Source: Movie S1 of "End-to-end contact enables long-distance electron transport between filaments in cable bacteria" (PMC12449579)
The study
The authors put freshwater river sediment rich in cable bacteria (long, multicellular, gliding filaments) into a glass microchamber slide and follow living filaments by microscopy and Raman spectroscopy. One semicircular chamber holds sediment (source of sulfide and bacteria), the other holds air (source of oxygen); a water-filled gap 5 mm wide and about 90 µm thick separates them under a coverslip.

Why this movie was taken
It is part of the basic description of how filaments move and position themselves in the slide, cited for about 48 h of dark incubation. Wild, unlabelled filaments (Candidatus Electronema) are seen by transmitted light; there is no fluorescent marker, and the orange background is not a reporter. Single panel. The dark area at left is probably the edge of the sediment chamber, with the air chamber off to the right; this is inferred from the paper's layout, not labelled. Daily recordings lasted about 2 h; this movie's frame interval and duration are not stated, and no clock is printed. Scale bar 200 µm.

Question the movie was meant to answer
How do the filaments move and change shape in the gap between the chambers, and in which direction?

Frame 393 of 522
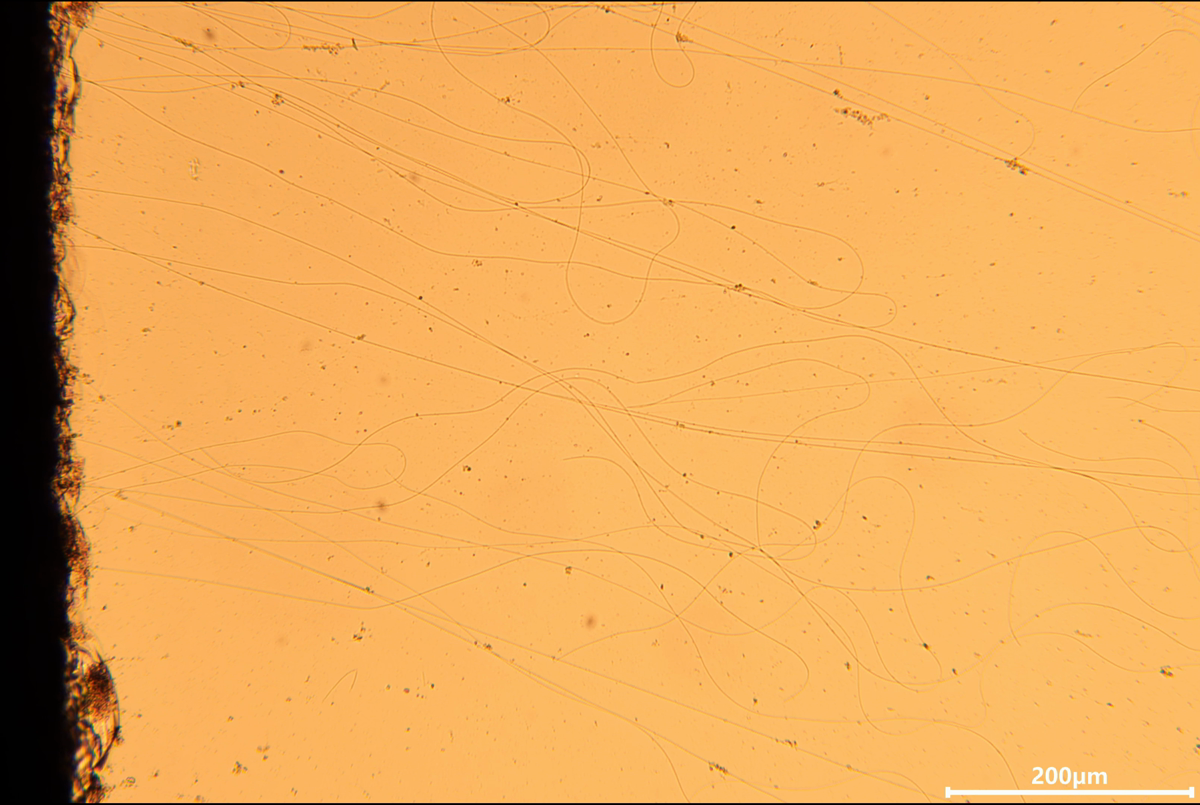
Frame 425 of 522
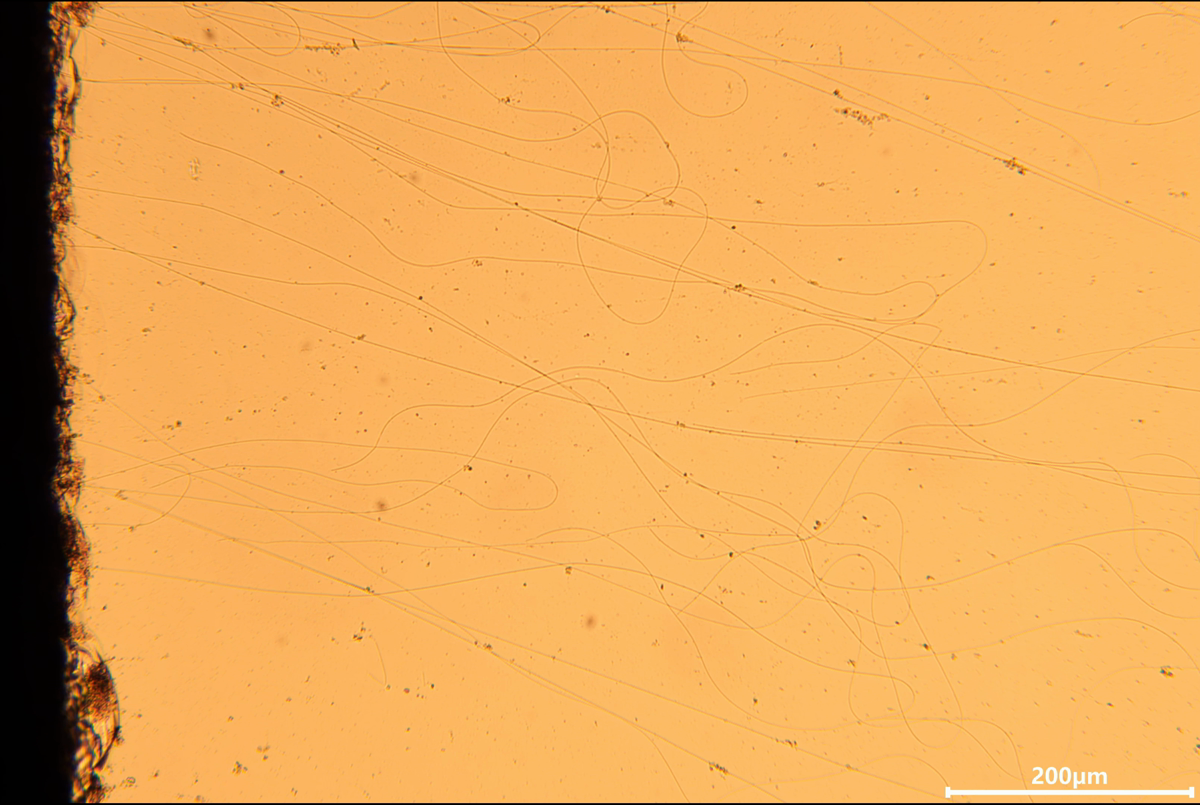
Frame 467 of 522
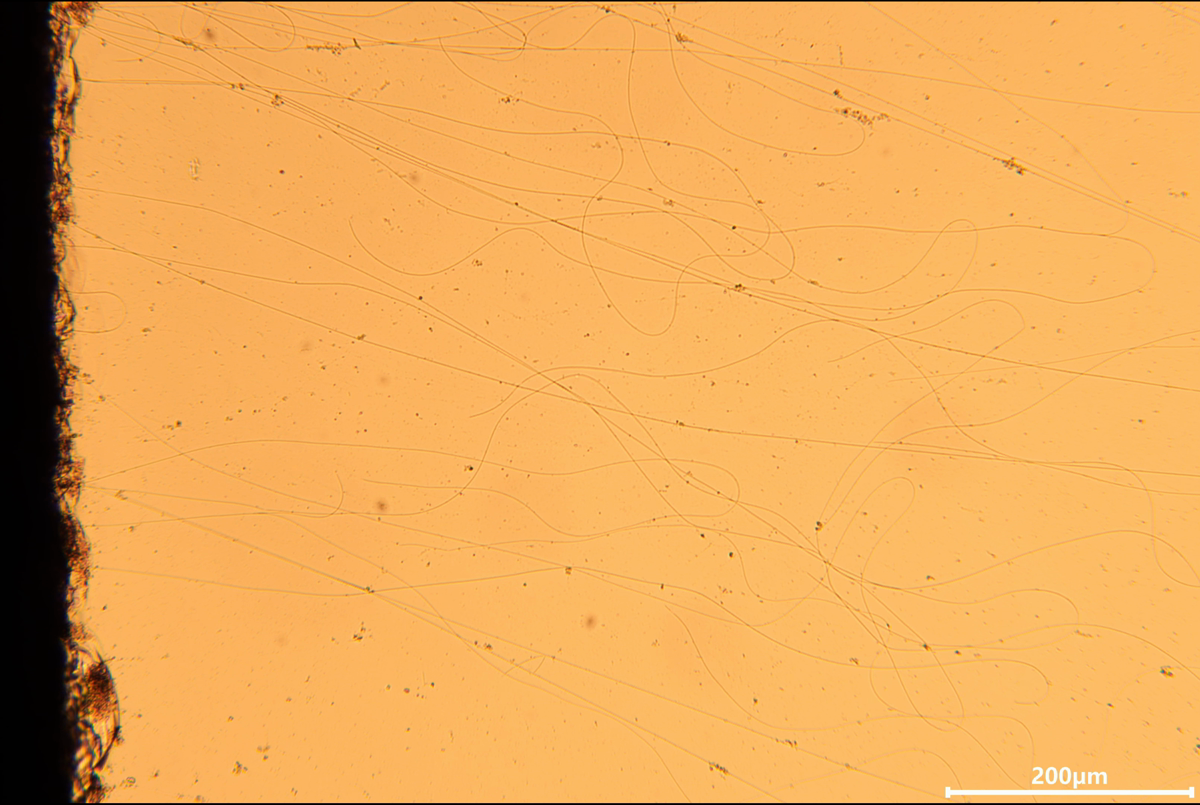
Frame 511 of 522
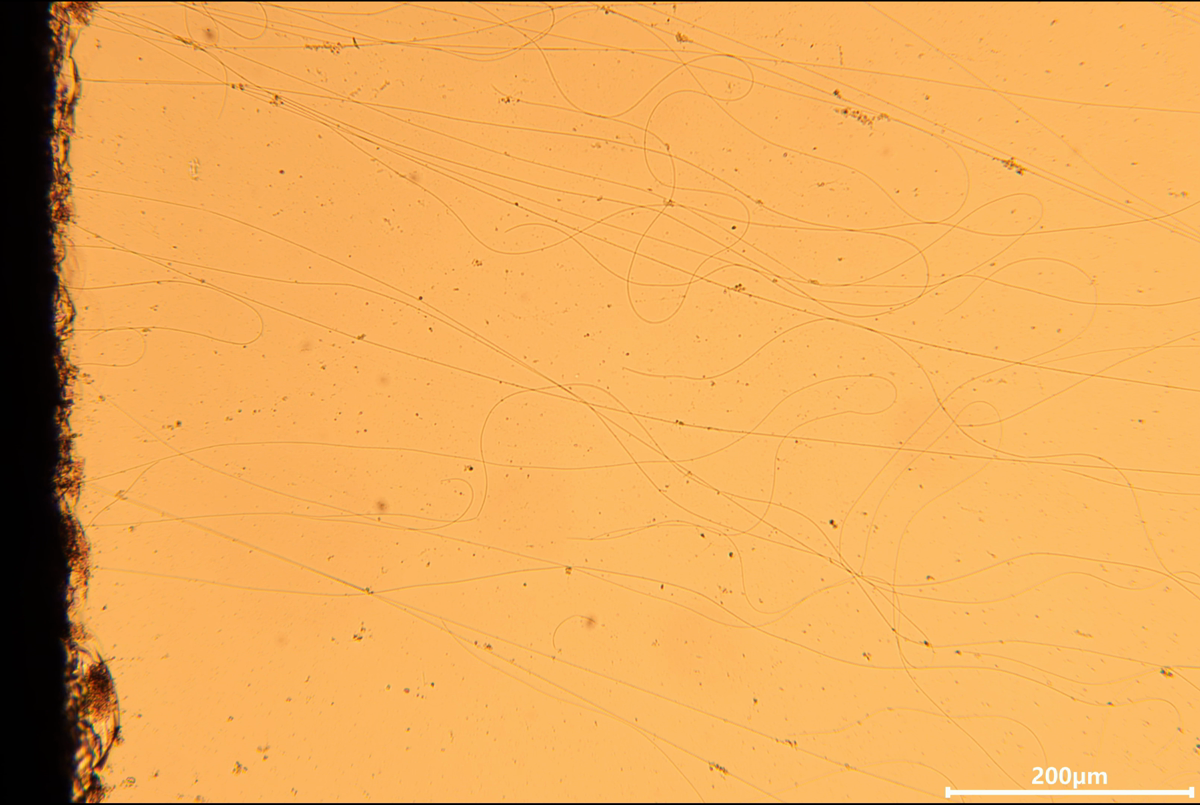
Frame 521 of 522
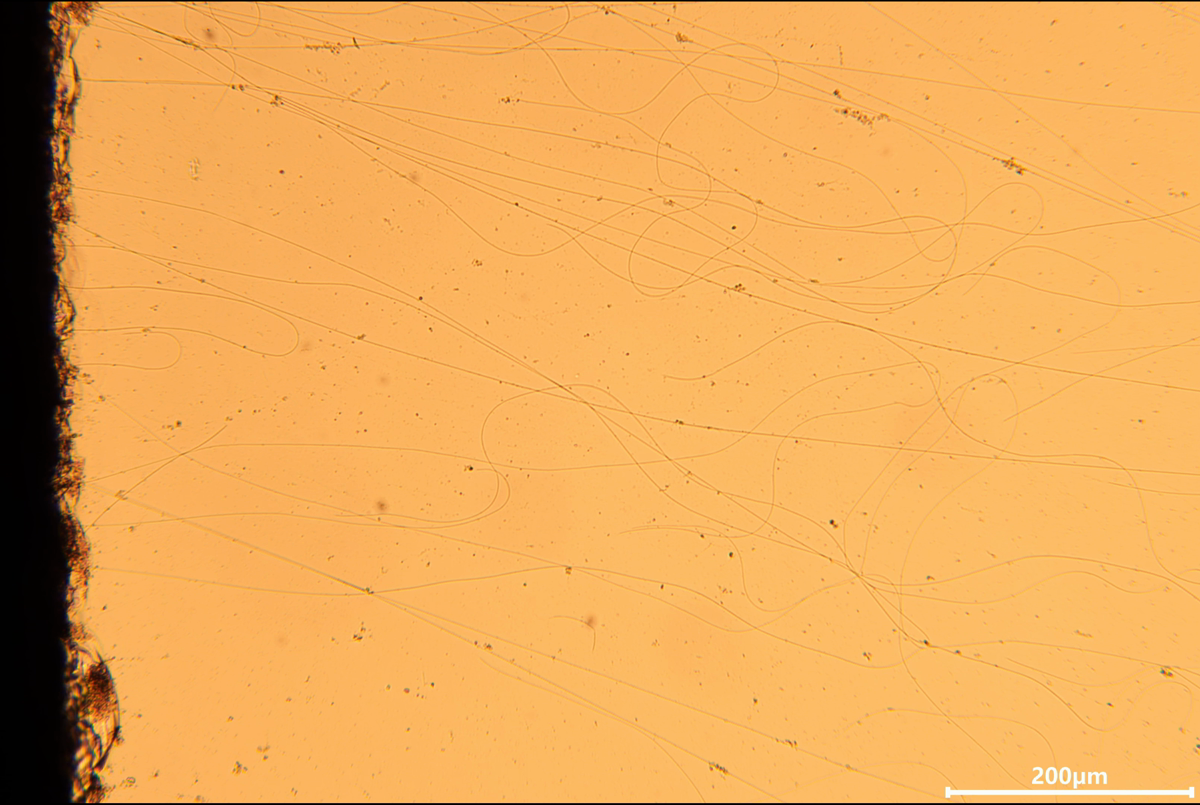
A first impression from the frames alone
A hooked filament travels bend first with its shape almost unchanged, so the bend must be carried broadside. Seen: across frames 461-511 the bend and short free arm move outward together while the hook keeps nearly the same form. Inference: pure lengthwise gliding around a bend would change the short arm's length. A conserved J means the same cells stay in the bend, and that part slips sideways over the surface. This fits cells in both arms pushing toward the bend, with weak surface grip at the bend. It also fits a short arm dragged passively by the long one. Forward-moving loops are described for cable bacteria; how thrust is arranged along one chain is, to my knowledge, unresolved.

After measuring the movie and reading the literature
Hooked bacterial filaments travel with their bend leading
Three of three folded cable bacteria filaments tracked, one of them a short piece attached to nothing, travelled with the fold in front while the arms kept their length; the source paper already reports that bent filament ends are pushed forward, and which part does the pushing is untested.

Cable bacteria glide over glass as long flexible chains. The question was whether a hooked chain travels bend first with the same cells in the bend, and what that says about its thrust. The thrust part is untested: no cutting, marked cells or contact imaging exists here, and a search for natural marks failed.

The motion is seen in 3 of 3 tracked filaments, chosen for clarity. The field is stable to 0.3 px. The named hook leaves the sediment as a closed half-loop and frees its tip by about frame 421-425. Over frames 441-513 its tip and bend each move about 195 um, while the arm between them stays at 32 +/- 4.5 um; its length changes at 1-5% of bend speed, 7% in the worst estimate. A second hook carries a 42 +/- 6 um arm through 284 um, changing at about 4%. Rolling filament through the bend would change the arm at a rate comparable with the bend's speed. So nearly the same cells stay in the bend, which moves broadside. Slow net lengthening of the arm is not excluded.

The shape is less constant than claimed: both hooks open to about 80-95 degrees of turn and close again.

The third case is a V-shaped fragment with two free ends, 51 um long. It travels 148 um, apex leading in 23 of 23 overlapping steps, with arms steady at 35 and 16 um, until it meets particles after frame 492. For this one filament no sediment link is needed. Static particles and its turning argue against flow.

The fragment heads along its long arm within a median 2 degrees, and its short arm is carried about 38 degrees off axis. That favours a driving long arm and a mostly carried short arm. The reopening of hooks, and loops whose arms both reach the sediment, leave room for push from both arms. Turning does not decide: it was away from the short arm over 420-492 but toward it beside debris near 408-422.

The source paper already says that terminal parts were bent in half loops and 'pushed forward by the rest of the filament'. That covers the finding and its passive reading. Figures 1, 4 and 6 add nothing on hooks; Supplementary Fig. S4 was unavailable. What is left is a measurement and one free fragment. The key earlier motility paper could not be opened, and the other three movies do not test the point.

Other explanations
(a) Both arms push toward the bend, about 35%. For: some loops have both arms running to the sediment; hooks reopen. Against: the one fragment's short arm does not move along its own axis. Turning does not decide: over frames 420-492 it turned about 200 degrees away from its short-arm side, but over about 408-422, beside debris, it turned toward that side; and unequal friction on a passive oblique arm also predicts turning away.
(b) Filament rolls through the bend: predicts arm change comparable with bend speed; measured 1-7% in hooks and about 1.5% in the fragment's long arm. Rejected as the main motion for these 3; untested for loops with both arms in the sediment.
(c) Push must come from the sediment: excluded for 1 of 3 (the fragment); open for the hooks.
(d) Flow: about 3%. Particles are static, the fragment turns through about 200 degrees apex first, neighbours slide on tracks.
(e) Tracing error at crossings: real for the named hook, whose long arm overlaps a neighbour; small for the isolated fragment.

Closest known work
Nearest: PMC12449579 (source, opened): same hooks, same movie, same direction, pushed by the rest of the filament. Left as new: the arm-length measurement and the one free fragment. 
PMC12286601 (opened): long gliding cyanobacteria buckle and form loops and plectonemes when their ends lose coordination; linked to reversals, not to a steadily travelling bend. 
PMC11178357 (opened): self-buckling of gliding cyanobacteria at obstacles; no bend-first travel in passages read. 
PMC11774119 (opened): review of cable bacteria methods; no bend-first account in passages returned. 
PMC10036481 (opened): only cites the motility paper. 
PMC12956854 (search abstract only): curvature preserved during gliding. 
Bjerg et al. 2016, 'Motility of electric cable bacteria', is the likeliest earlier description and was not in the open collection.

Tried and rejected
Kymographs along arms for moving marks: no usable marks and no positive control, so uninformative. First traces of hook 2 took wrong branches. Straight-line fit of the fragment locked onto a neighbour; replaced by skeletons. Idea that the named hook has two free ends: the tail near x 137-335 px cannot be separated from an overlapping neighbour. Turning direction as a test of thrust: both models allow it and the fragment turned both ways. Three-frame averaging gave ghost doubles; single frames used.

